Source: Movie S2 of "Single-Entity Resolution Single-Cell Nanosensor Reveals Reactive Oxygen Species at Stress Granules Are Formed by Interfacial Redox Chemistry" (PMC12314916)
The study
The authors use a carbon-fibre nanotip electrode to measure reactive oxygen species at stress granules, membraneless assemblies in the cytoplasm, both in living human U2OS cells and after separating the granules from cells. Arsenite is the stressor they use to induce the granules.

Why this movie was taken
It is a fluorescence-microscopy companion to electrode recordings made in single cells during arsenite exposure, so the timing of the two can be compared. Live U2OS cells are filmed with 500 µM arsenite. There is one panel and one green channel; the text available does not name the green marker, though it is presumably a fluorescently tagged stress-granule protein. The printed clock runs from 5 to 40 min, presumably counted from arsenite addition (not stated). There are about 53 distinct frames; the interval is not stated. Scale bar 10 µm.

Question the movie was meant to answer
Does the distribution of the green signal in the cells change during arsenite treatment, and if so, when and where?

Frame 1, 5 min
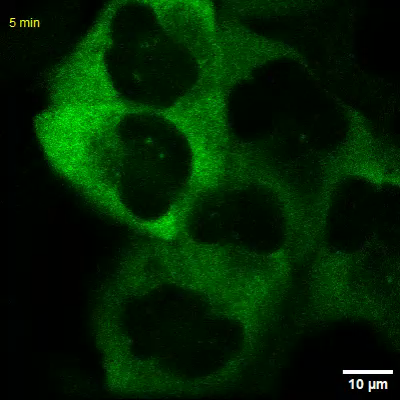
These U2OS cells, a human osteosarcoma line, carry a fluorescent reporter, unnamed but presumably a stress-granule protein such as G3BP1. In unstressed cells, proteins of this kind are soluble in the cytoplasm while most mRNAs sit on translating ribosomes. Arsenite binds protein thiols and raises reactive oxygen species. From other work, it activates the kinase HRI, which phosphorylates eIF2α and blocks initiation; ribosomes then run off, and the exposed mRNA binds G3BP1 and condenses with it into granules. The movie tests whether and when the reporter makes that switch, for comparison with the electrode recordings.

At 5 min, the cells show no cytoplasmic granules. The reporter fills the cytoplasm smoothly and is largely excluded from the nuclei, as expected for a dispersed cytoplasmic protein. Neighbouring cells differ several-fold in brightness, probably reflecting different expression levels, which could matter because higher scaffold concentration favours condensation. In the brightest cell, a dimmer zone beside the nucleus is probably crowded with organelles that exclude the reporter. Two faint foci lie within that cell's nuclear outline, with a few similar specks elsewhere; they could be nuclear bodies or autofluorescence, and I would not count them as stress granules. Arsenite may already be acting upstream, but this reporter would not show it.

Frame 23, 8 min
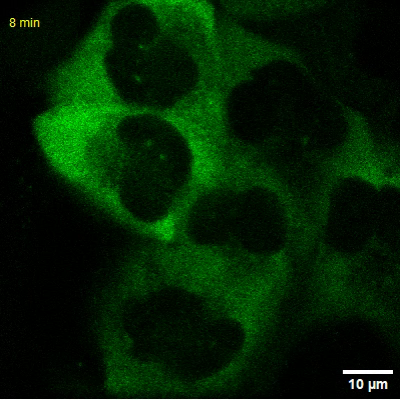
The cells still hold the reporter in its dispersed, soluble state at 8 min. It remains smooth through the cytoplasm of both bright and dim cells, with no persistent cytoplasmic granules, so even the highest expressers have not condensed it. This is probably the lag before assembly: arsenite must enter, eIF2α phosphorylation must build up, and ribosomes must run off before enough bare mRNA is available to crosslink the scaffold. The reporter shows none of those steps, so a lag this short cannot tell us which one is limiting.

The two foci inside the brightest cell's nuclear outline have held their positions for 3 min, as has one in the cell above. That rules out noise and favours anchored structures, perhaps nuclear bodies, over freely moving vesicles. Their presence from the start, without growth, still argues against stress granules. The diffuse nuclear signal stays flat while the image becomes grainier, so there is no sign of nuclear import.

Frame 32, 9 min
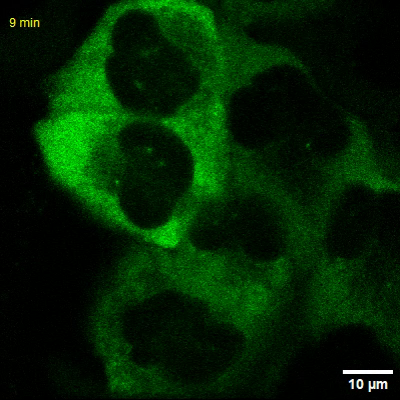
The reporter is still overwhelmingly dispersed at 9 min, but the brightest cell now has one candidate for an early granule: a small, compact focus at the edge of its nucleus, bordering the dim juxtanuclear zone, where none was visible at 8 min. If it is a stress granule, the scaffold has begun to nucleate locally on ribosome-free mRNA, in a cell whose high expression would probably favour that. One focus is weak evidence, though. The nuclear outlines changed together between these frames as the whole field shifted by just over 1 µm, which points to a stage and focal shift, so an existing speck may simply have come into view. Growth, or similar foci appearing nearby, would settle it.

The surrounding cytoplasm has not dimmed, so little reporter has left the soluble pool. The intranuclear foci remain without clear growth, as does the speck by the neighbouring cell's nucleus, which looks sharper. The dim zone beside the upper cell's nucleus, faintly present from the start, is now clearer, consistent with an organelle-rich region that excludes the reporter.

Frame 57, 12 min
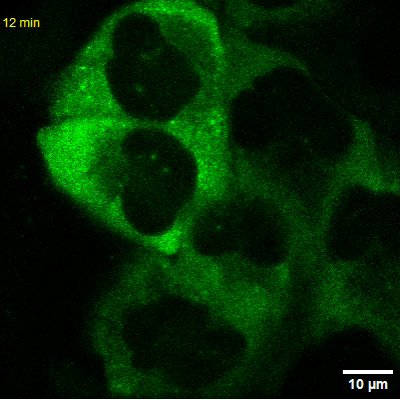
The first convincing stress granules are probably nucleating now. The upper cell's cytoplasm, still smooth at 11 min, holds many tiny foci by 12 min, scattered beside the nucleus, along the cell margin and in the bright cytoplasm bordering the brightest cell. Near-simultaneous nucleation at many sites fits a threshold: enough ribosome-free mRNA has probably accumulated for the scaffold to condense wherever both are present. The surrounding cytoplasm stays bright, so most reporter is still soluble. A focal shift may sharpen the foci, but would not easily explain so many new ones concentrated here.

The brightest cell's large cytoplasmic lobe remains essentially smooth, so reporter level alone does not set the order; cells may differ in eIF2α phosphorylation or endogenous scaffold. Dimmer neighbours show no clear granules. The perinuclear focus I flagged at 9 min persisted to 10 min, then faded without growing, so it was probably not the start of assembly. The intranuclear foci remain, a separate population.

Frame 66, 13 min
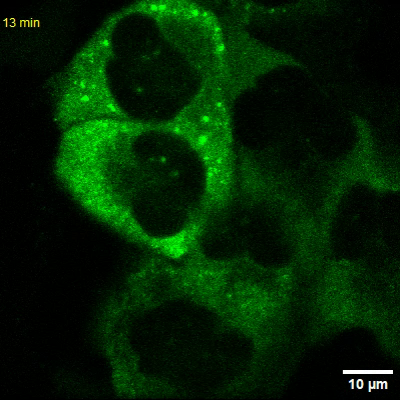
The upper cell's stress granules are now growing: tiny foci have given way within about a minute to compact bodies, the largest 1–2 µm across, beside the nucleus and along the cell margin. This supports the nucleation call at 12 min. Some intranuclear foci also brighten a little, so sharper focus contributes, but it would not create this many bodies in cytoplasm that was smooth at 11 min. Growth this fast suits a condensate that is recruiting soluble scaffold and mRNA and perhaps fusing, though no fusion is resolved. The cytoplasm around the granules looks somewhat dimmer, as depletion would predict, but the granule-free lobe of the brightest cell dims too, so I would not attribute that to recruitment yet.

A dim cell at the upper edge now has a row of small foci, so assembly does not require high reporter levels. The brightest cell's main lobe still lacks clear granules, but compact foci now lie against the far side of its nucleus, in a cytoplasmic rim that is probably its own, although no seam with the upper cell is resolved there. Its outer corner has rounded and drawn inward by 1-2 µm, probably a shape change from stress or contact with neighbours.

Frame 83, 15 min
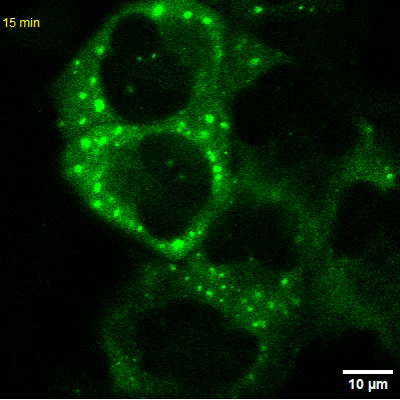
Stress-granule assembly has now spread through most of the visible cells, and the brightest cell's main lobe has caught up. It turned clumpy at 14 min and by 15 min holds compact granules up to about 2 µm across, 2–3 min after the upper cell and also after the foci beside this cell's own nucleus, so onset probably differs between regions of one cytoplasm as well as between cells. The dim lower cell went from a few faint specks to dozens of small granules, and cells to the right show a few. Such near-synchrony probably reflects each cell crossing the same threshold of ribosome-free mRNA at a slightly different time.

The lobe's diffuse signal falls by about an eighth from 13 to 14 min while the dim cells nearly hold steady, as recruitment from the soluble pool would predict. Its further fall of about a sixth by 15 min is not specific: cytoplasm in the lower right-hand cell, still free of granules, loses about a fifth in the same minute. Focus or illumination probably explains much of that step. The upper cell has fewer tiny foci and larger bodies, consistent with coalescence or ripening; no merger can be followed. The lower cell's granules are smaller, perhaps because they are younger or have less scaffold. Intranuclear foci do not grow, so condensation remains cytoplasmic.

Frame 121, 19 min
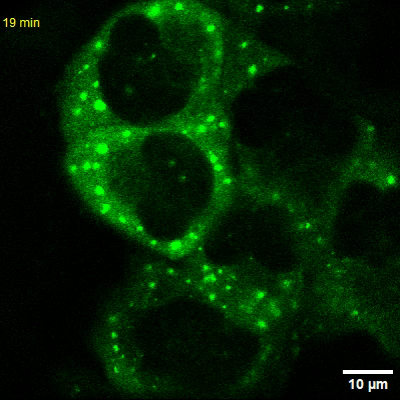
The stress granules are passing from rapid formation to coarsening, and the brightest cell now gives the first followable sign of fusion. Two neighbouring granules in its lobe at 15 min become one elongated body at 16–17 min, then a single compact, rounder granule by 18–19 min. Relaxation over a couple of minutes suggests a liquid-like condensate with surface tension, though an overlap in depth cannot be fully excluded. Other close neighbours, including those lining the nucleus, stay separate, so contact does not always lead to merger.

The dim lower cell adds a row of granules on its far side, while many tiny foci in its crowded region give way to fewer, larger ones, probably by coalescence or ripening. The dim cells to the right gain scattered granules from 16 min, extending assembly to late responders. The brightest cells' cytoplasm keeps substantial diffuse reporter without clear further dimming, suggesting that net recruitment has slowed toward a balance between soluble and condensed pools.

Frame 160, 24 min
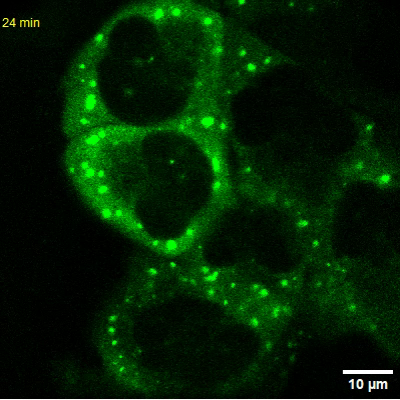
The stress granules are now mainly coarsening, with fusion the most visible route. Where the two brightest cells meet, two neighbouring granules join into an elongated body by about 21-22 min and become nearly round by 24 min, a second sequence supporting the liquid-like behaviour inferred at 19 min. Relaxation is not always that quick. Along the brightest cell's nucleus, another pair joins into a rod about 3.5 µm long that is still twice as long as wide at 24 min. In the upper cell a third pair joins beside the nucleus at 20-21 min and also stays elongated. The rod could be confined by narrow cytoplasm, but the upper cell's pair has more room, so viscous or partly crosslinked material is the likelier common cause.

Contact does not guarantee fusion. In the brightest cell's lobe, two granules appear joined at 23 min but are distinct again at 24 min, and a smaller granule drifts up to a large one without clearly merging. Overlap in depth could mimic some contacts.

The dim cells keep their scattered granules. Substantial diffuse reporter persists without an obvious further drop, so redistribution among existing granules probably now outweighs net recruitment. One intranuclear focus brightens without widening, as better focus would do, so these still do not grow.

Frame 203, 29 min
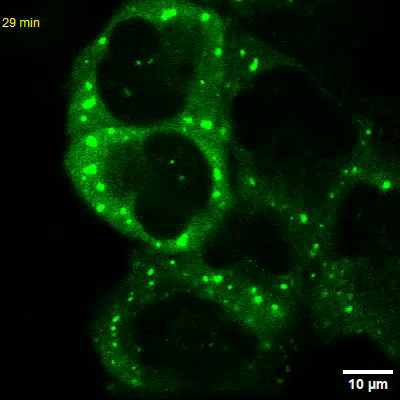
The stress granules keep coarsening by fusion, with little sign of new assembly. In the brightest cell's lobe, the pair that touched and separated by 24 min becomes one compact body by about 26 min and stays so, suggesting the earlier contact was a delayed encounter. At that cell's nuclear pole, a large granule and its smaller neighbour close the gap over several minutes, touch by 27-28 min and form one elongated body at 29 min. Pairs at the upper cell's margin and in a dim neighbour also come into contact by 29 min but have not rounded, so encounters occur in high and low expressers alike while fusion there is unproven. Approach seems slower than joining, so encounters in crowded cytoplasm probably limit the rate.

The elongated granule beside the brightest cell's nucleus still has not rounded, consistent with confinement or greater viscosity. Its lower neighbour disappears at 27-28 min but returns, probably through depth movement, not fusion. Diffuse reporter persists; the darker background and sharper intranuclear foci at 29 min suggest refocusing, so I would not infer further recruitment or new granules from them.

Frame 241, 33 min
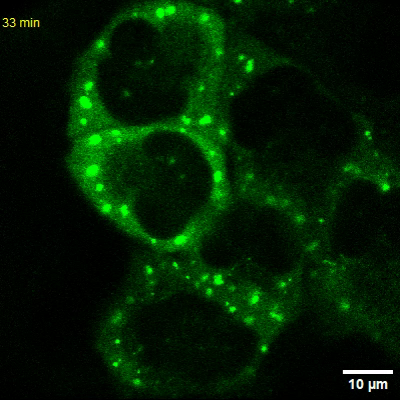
The stress granules continue to coarsen by slow, selective fusion, with no clear new wave of assembly. In the brightest cell's lobe, two neighbours still distinct at 31 min touch at 32 min and form one compact body by 33 min. The large granule above them loses its small satellite, probably by absorption. The rod beside that cell's nucleus is now shorter and more oval, about 2.6 µm long at 33 min, so it may be relaxing very slowly, although tilting in depth would look similar. The body at the nuclear pole is about as elongated at 33 min as when it formed at 29 min, so surface tension has not visibly rounded it.

The upper cell gives the counterexample. The pair in contact at 29 min shows two lobes from 30 min and still touches without rounding at 33 min. Its granules may be sticky but resist merging, perhaps through internal RNA-protein crosslinks.

From 32 min a focal shift softens granules in the dim right-hand cells and fades the intranuclear foci, so I would not read those losses as disassembly. Diffuse reporter persists around the granules, so condensation remains incomplete.

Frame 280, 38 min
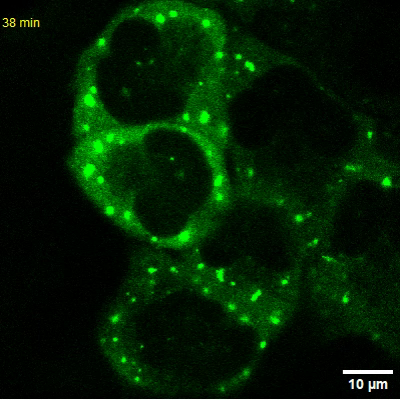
The stress granules have reached a slow, near-steady phase in which contacts are common but completed fusions are few. In the upper cell, the pair that touched without rounding at 33 min comes apart by 37-38 min, so those granules adhered or lay close without mixing. In the brightest cell's lobe, a large granule and its smaller neighbour close up at 36-37 min, then are distinct again at 38 min. Surface crosslinking or ageing of the RNA-protein network could resist merger, though overlap in depth could mimic either contact. Near the border between these cells, the large body that formed early in coarsening turns but keeps an oval shape, about 2.6 by 2 µm. A small doublet beside it reads as one body from 36 min, a possible fusion, but the change spans a defocused minute.

From 36 min, granules in the dim right-hand cells, the lower neighbour beside the brightest cell's nucleus and the intranuclear foci sharpen together. This supports focus, rather than disassembly, as the cause of their earlier fading. Diffuse reporter persists and granules show no sign of dissolving, consistent with continued stress and a stable balance between soluble and condensed pools.

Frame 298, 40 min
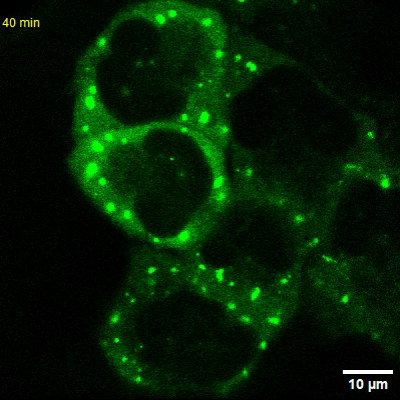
The stress granules end the movie in a near-steady state: between 38 and 40 min they shift slightly, with no clear fusion, dissolution or new wave of assembly. In the brightest cell's lobe, the large granule and its smaller neighbour stay distinct, as does the upper cell's closely spaced pair. A doublet in the dim cell beside it keeps two lobes, and elongated granules in the lower cells have not rounded. Such persistent shapes fit partial crosslinking or ageing of the RNA-protein network, though clustering without mixing is equally possible. The fading of a few small granules, alongside the softening of the one beside the brightest cell's nucleus, is probably focal drift.

Diffuse reporter persists and the intranuclear foci never grew. Overall, the reporter moved from soluble to condensed mainly at 12-16 min, only in the cytoplasm, then redistributed among existing granules. That timing can be compared with the electrode recordings, but the reporter does not show reactive oxygen species.

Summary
Stress granules form when stalled translation releases mRNA that condenses with scaffold proteins. From other work, arsenite does this through HRI and eIF2α phosphorylation; this movie shows only the reporter, presumably such a scaffold. From 5 to 11 min the U2OS cells keep it dispersed in the cytoplasm, apart from a few foci, mostly intranuclear, that never grow. At about 12 min the upper bright cell nucleates many tiny cytoplasmic foci, which become compact granules by 13 min, when foci also lie beside the brightest cell's nucleus. That cell's main lobe and the dim lower cell follow by 14-15 min, and the dim right-hand cells gain most of theirs by 16-19 min. In other U2OS cells carrying G3BP1-GFP at the same dose, granules began at about 6 min and grew and fused until about 20 min [PMC10824102], so this order of events is typical but later on this clock. Diffuse signal in the bright cells begins to fall as granules appear, consistent with recruitment, but the largest drop, at 15 min, is shared by a cell without granules and is probably mostly optical. From 16 min granules coarsen: some neighbours join and round up within a few minutes, suggesting liquid-like behaviour, some joined bodies stay elongated for ten minutes or more, and others touch and separate. By 38-40 min the granules are nearly steady, with substantial reporter still soluble and no clear dissolution.

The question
Yes. The reporter shifts from smooth to granular, only in the cytoplasm. The 5 min frame shows none of this; the 12 min frame shows the first foci, in the upper cell; 13-15 min shows rapid growth and spread; and 19 min shows granules in nearly all visible cells. The 29 and 40 min frames show fewer, larger bodies in the bright cells. The movie answers when and where clearly for this field. It does not by itself prove that arsenite is the cause, since no untreated control is shown, or that the bodies are stress granules, since the marker is unnamed. The clock's zero is also assumed, and reactive oxygen species are not reported.

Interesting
1. Reporter level does not set the order of onset: the main lobe of the brightest cell granulates 2-3 min after the upper cell, and a dim cell has foci by 13 min. The brightest cell's thin rim beside its nucleus probably precedes its lobe, so local conditions may matter too. Cells may differ in arsenite uptake, eIF2α phosphorylation or endogenous scaffold. The order of these regions is fairly certain, the cell boundary at the rim less so, and the cause unknown. Test by imaging a translation reporter and a membrane marker in many cells, then staining the same cells for phospho-eIF2α.

2. Granules merge selectively: some pairs fuse, while the upper cell's pair touches around 29-33 min and separates by 37-38 min. Crosslinking or ageing could resist merger. I am moderately sure, because depth overlap can mimic contact. Fast z-stacks with photobleaching recovery at early and late times would test it.

3. The brightest cell's pointed outer corner draws in by about 2 µm at 13-14 min, about when its granules appear. The outer margins of both bright cells then creep inward by roughly another 2-3 µm by 40 min, while the dim lower cell's facing margin barely moves. Oxidative stress may alter adhesion or actomyosin tension independently of condensation. The retraction is clear in two neighbours, but the link to granules is a guess. Test with actin and adhesion markers in G3BP1/2-knockout cells given arsenite.

